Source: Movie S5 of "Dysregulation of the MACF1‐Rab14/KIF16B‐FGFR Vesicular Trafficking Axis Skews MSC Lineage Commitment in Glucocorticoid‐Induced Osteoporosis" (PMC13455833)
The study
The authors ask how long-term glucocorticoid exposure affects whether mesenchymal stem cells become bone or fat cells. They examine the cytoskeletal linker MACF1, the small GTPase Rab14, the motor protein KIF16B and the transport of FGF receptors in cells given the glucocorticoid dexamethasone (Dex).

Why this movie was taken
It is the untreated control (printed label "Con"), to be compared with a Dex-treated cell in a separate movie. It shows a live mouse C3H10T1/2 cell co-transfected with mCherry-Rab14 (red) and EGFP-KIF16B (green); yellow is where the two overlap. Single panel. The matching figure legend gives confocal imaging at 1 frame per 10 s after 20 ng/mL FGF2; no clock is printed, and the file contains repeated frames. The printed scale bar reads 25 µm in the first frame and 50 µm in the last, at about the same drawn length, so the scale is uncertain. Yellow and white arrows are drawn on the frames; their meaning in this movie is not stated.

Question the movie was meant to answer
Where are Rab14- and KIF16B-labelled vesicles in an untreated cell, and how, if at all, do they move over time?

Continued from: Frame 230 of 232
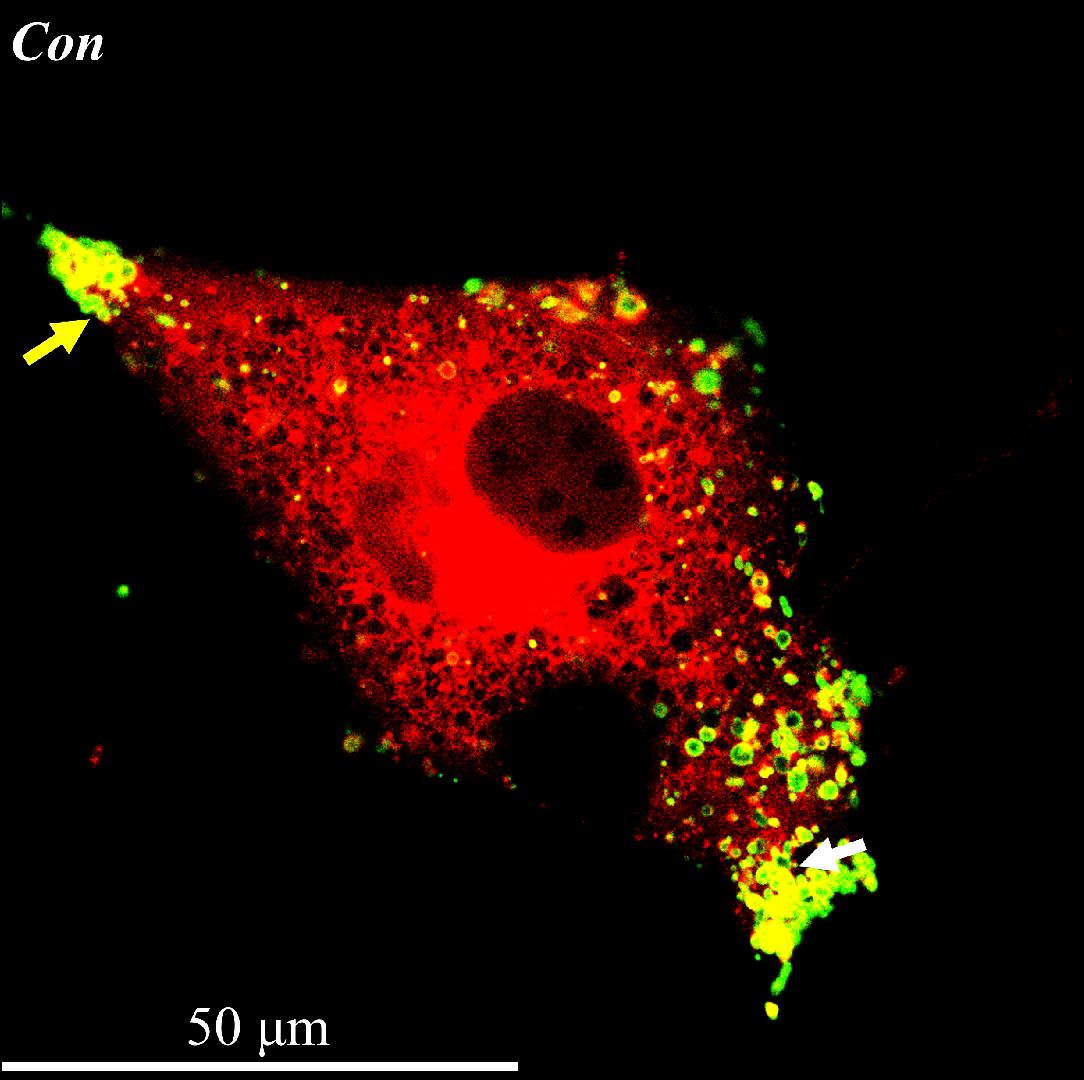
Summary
In this cell, given FGF2 but no dexamethasone, Rab14 keeps a dense perinuclear pool, probably Golgi and recycling membranes, while KIF16B mainly occupies ring-like, probably endosomal vesicles near the periphery. In other work, GTP-bound Rab14 binds KIF16B, and the motor carries FGF-receptor cargo (PMC10494930).

At frame 1, vesicles already fill the left and upper corners, the edge beside the nucleus and the lower pole. The file holds only 14 different images: the first lasts to frame 38, the view then changes every 13 frames from 39 to 195, and the last is held to the end. By frames 91 and 130, the arrowed left-corner vesicle nears and joins the tip cluster. From frame 169 on, double-labelled endosomes are packed into the left and lower tips. Meanwhile the upper corner retracts and holds fewer vesicles, and the clump beside the nucleus disperses. Clusters repeatedly reopen into separate rings, so grouping is largely reversible. The arrowed lower-pole ring keeps its place relative to the nucleus through frame 142, shifts back toward the body by most of its diameter at 143, and cannot be recognised from 156. The Rab14 hub persists throughout.

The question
The movie answers location fairly clearly and movement only partly. Frames 1, 91, 130, 168 and 230 all show a central Rab14 pool and mainly peripheral KIF16B vesicles, many carrying both proteins, with some shared puncta near the hub. The share that appears double-labelled rises and falls with focus and saturation, so it does not measure recruitment.

Vesicles do move. The steps at frames 91 and 130 best support local outward movement at the left corner: the arrowed vesicle shifts about as far as the large lower-pole ring is wide, while the nucleus and detached fragment barely move. Inward shifts and edge retraction also occur, and no vesicle can be followed from hub to edge. The bar keeps its length and the cell its magnification when the label changes; a nucleus about 18 by 13 µm favours the 50 µm label. On that scale each step is 2 to 3 µm, and at the legend's 10 s interval about 0.3 µm/s, close to the 0.25 µm/s reported for KIF16B (PMC10494930). Without a clock this is only a consistency check. FGF receptor is unlabelled, and one cell cannot show a dexamethasone effect.

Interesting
The cell's corners do not fare alike. The upper one draws in by about a quarter of the scale bar from frame 1 to 230 and loses vesicles, while the left and lower tips stay packed. Endosomes may be concentrating along one axis as the cell repolarises, or retraction may simply displace them. The difference is clear, its cause uncertain. MACF1 (ACF7) guides microtubule plus ends to focal adhesions in other cells (PMC5476826), so imaging microtubules and adhesions, with KIF16B depleted or motor-dead, would test this.

KIF16B beads lie on thin processes beyond the tips (frames 130 and 168). They could be endosomes in retraction fibres or migrasomes, the vesicles that form on such fibres. Confidence in the beads is high, in their identity low. TSPAN4, a membrane dye and faster imaging would help.

A bay lacking both markers opens between the body and lower pole at frame 143 and stays empty to the end, where faint Rab14 had extended before. Rab14 in the neck beside it returns by 195, so loss of focus alone is unlikely. It could be a retracted, concave edge, a vacuole or very thin cytoplasm; z-stacks with membrane and volume markers would distinguish them.

